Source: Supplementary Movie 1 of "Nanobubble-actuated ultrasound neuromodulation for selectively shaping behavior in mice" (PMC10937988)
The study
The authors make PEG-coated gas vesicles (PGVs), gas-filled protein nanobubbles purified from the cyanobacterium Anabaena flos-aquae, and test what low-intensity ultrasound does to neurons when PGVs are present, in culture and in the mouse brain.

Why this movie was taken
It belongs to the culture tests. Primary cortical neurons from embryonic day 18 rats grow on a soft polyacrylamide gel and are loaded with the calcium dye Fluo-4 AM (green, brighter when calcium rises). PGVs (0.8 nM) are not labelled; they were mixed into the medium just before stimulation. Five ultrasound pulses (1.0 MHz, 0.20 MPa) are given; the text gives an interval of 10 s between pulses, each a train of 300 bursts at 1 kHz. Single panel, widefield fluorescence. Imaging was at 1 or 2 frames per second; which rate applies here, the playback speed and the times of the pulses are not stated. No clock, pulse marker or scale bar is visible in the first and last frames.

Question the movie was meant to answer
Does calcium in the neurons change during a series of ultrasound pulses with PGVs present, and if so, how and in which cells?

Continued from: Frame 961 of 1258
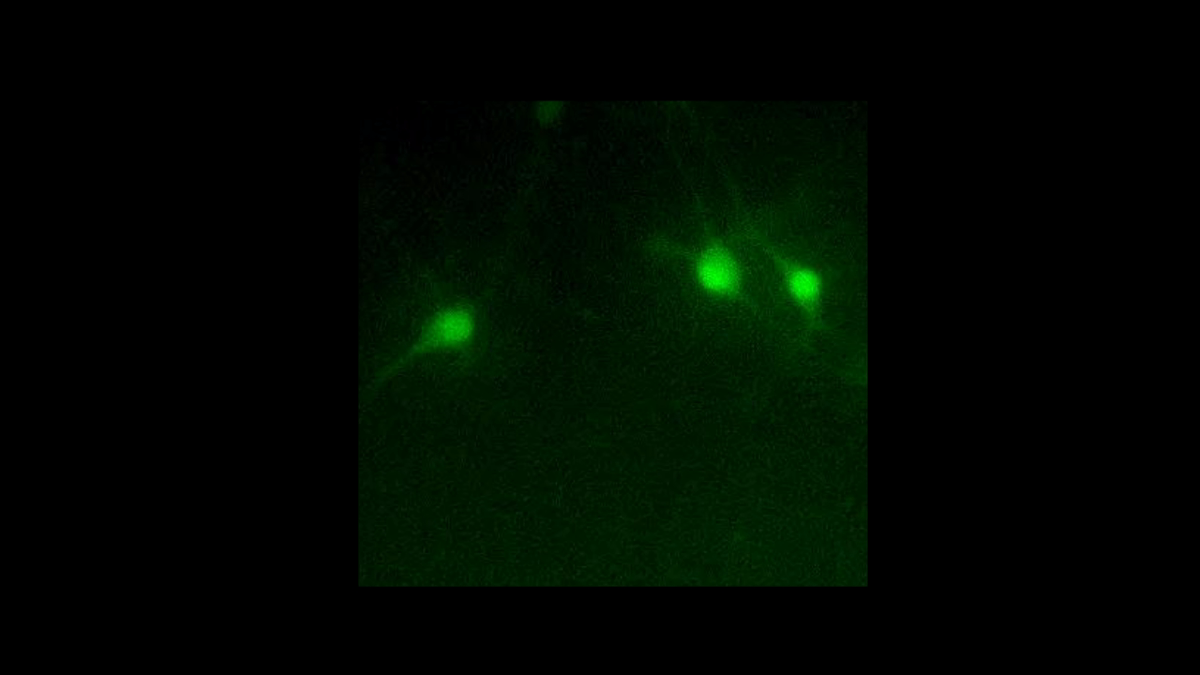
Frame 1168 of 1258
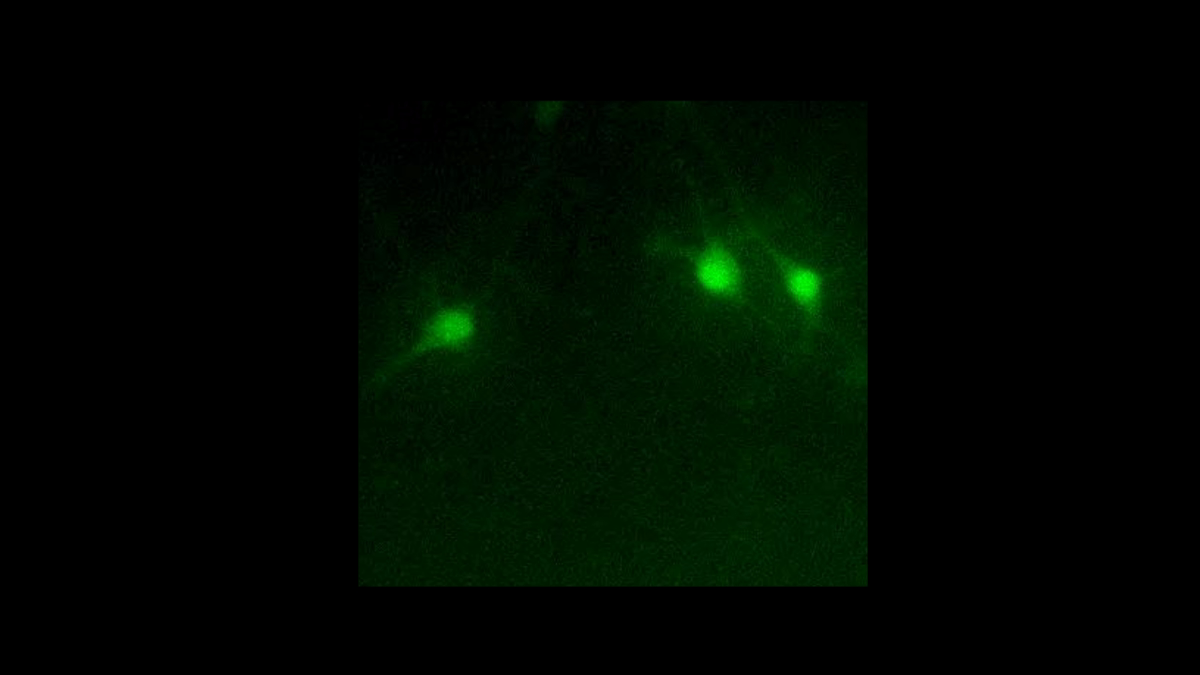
The neurons are still recovering about 68 s after the fifth pulse: Fluo-4 in the three somata has eased further, from about 14 to 15% to about 13% above rest, and the edge cell has fallen most of the way to its baseline. No "US ON" label or new step appears.

The change is slow and small, and bleaching could supply part of it, but it runs downward in all four cells. In other cultured neurons, glutamate overload can lead, after a delay, to a second collapse of calcium control as mitochondria fail (PMC9313431). No such climb is visible here, and the somata keep their shape and dye, so the cells appear to be containing the load. In a related study with uncoated gas vesicles, neurons took up no propidium iodide and kept their shape after ultrasound (PMC8564444), which also argues against lasting membrane damage. A minute or so is too short to exclude later harm, however.

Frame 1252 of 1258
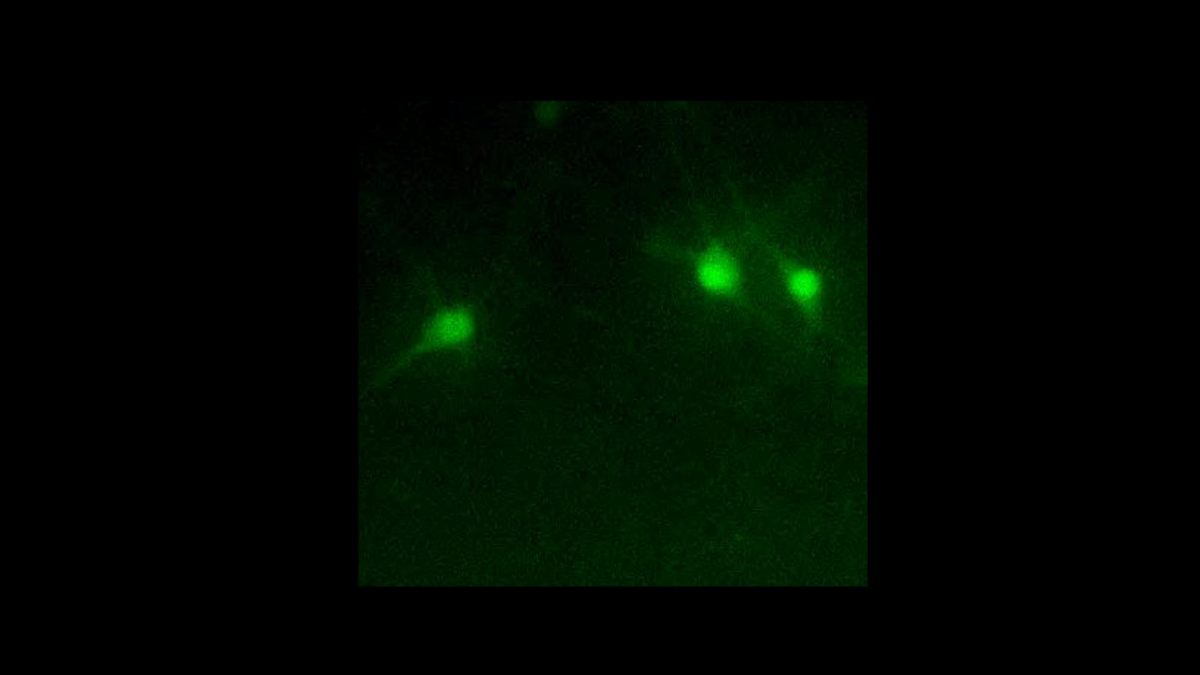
The neurons end the movie partly recovered, about 78 s after the fifth pulse. Fluo-4 in the three somata changes little within this last interval and stands at about 11 to 13% above rest, against 19 to 24% at the fifth peak; the close pair has lost about a third of its rise and the isolated neuron about half. The edge cell is close to its baseline. No new step or "US ON" label appears.

In answer to the movie's question, calcium rose with each of the five labelled pulses in all three clear neurons, within about a second, and began to fall again within seconds. The edge cell followed the same pattern, less clearly at the fifth pulse. The peaks stayed nearly constant, while the floor between pulses climbed because recovery was unfinished when the next pulse came. The responses are therefore rapid and repeatable, and reversible in direction, though the somata do not return fully to rest in the time shown. PGV dependence and the channels involved need ultrasound-only controls and blockers, and complete reversal needs a longer recording.

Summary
Neurons keep cytosolic calcium low by pumping it out or into stores, so opening calcium-permeable channels makes Fluo-4 brighten. PGVs probably turn ultrasound pressure into force on the membrane, opening mechanosensitive channels and then voltage-gated ones. The cells rested until about frame 260, roughly 31 s at 8.4 movie frames per second (84 frames and ten camera images per 10 s gap). Five "US ON" labels then appear, near frames 259, 343, 427, 511 and 595, and none later. At each one calcium rose in all three clear somata within about a second, reaching 17 to 24% above rest after subtracting the surrounding haze, and then began to fall. About 40% of the first rise was cleared before the second pulse. Peaks stayed nearly constant, but the floor between pulses climbed from about 9 to 13% to 15 to 18%, so the later steps were smaller. After the fifth pulse the cells recovered slowly, to about 11 to 13% by frame 1252, 78 s later. They showed no swelling or dye loss.

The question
Yes. Calcium rose with every pulse in all three clear neurons (around frames 262, 346, 430, 514 and 598) and fell between pulses. The faint edge cell followed, though its fifth step barely cleared the noise, and it was close to baseline by the end. The isolated neuron's taper rose clearly with the first and third pulses. Outlines, position and sharpness held, and the cell-free area changed less in proportion and with a different time course, so neither a focus shift nor a general light change explains the responses. The movie cannot show that PGVs were needed or which channels opened. It has no ultrasound-only or PGV-only culture control, and the paper's other movies show mice. In a related study with uncoated gas vesicles, neurons responded repeatedly and reversibly to such pulses but not without vesicles, and a mechanosensitive channel blocker reduced the response (PMC8564444).

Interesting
1. Peaks stay nearly constant while the floor rises, so each pulse restores a similar level rather than adding a fixed amount. Channel inactivation, stronger extrusion at high calcium or dye flattening could set the limit. I am confident of the pattern, not of the cause. Test it with a low-affinity or ratiometric dye and with pulses given at longer intervals.

2. Recovery after the fifth pulse is much slower than between the early pulses, and the somata end only a third to a half recovered. Mitochondrial release, a slowly closing leak or weakened sodium–calcium exchange could explain this; bleaching may account for part of the late fall. Confidence is moderate. Remove external calcium on the tail, block mitochondrial calcium release and record for longer.

3. The cell-free background brightens in a staircase, one step per pulse, by about 30% in all, and stays up while the somata recover. Dye leaving cells, calcium held up in out-of-focus cells or altered light scattering by PGVs could cause it. I am fairly sure of the steps and not of the source. Test cell-free medium with PGVs and dye, and the same field without PGVs.

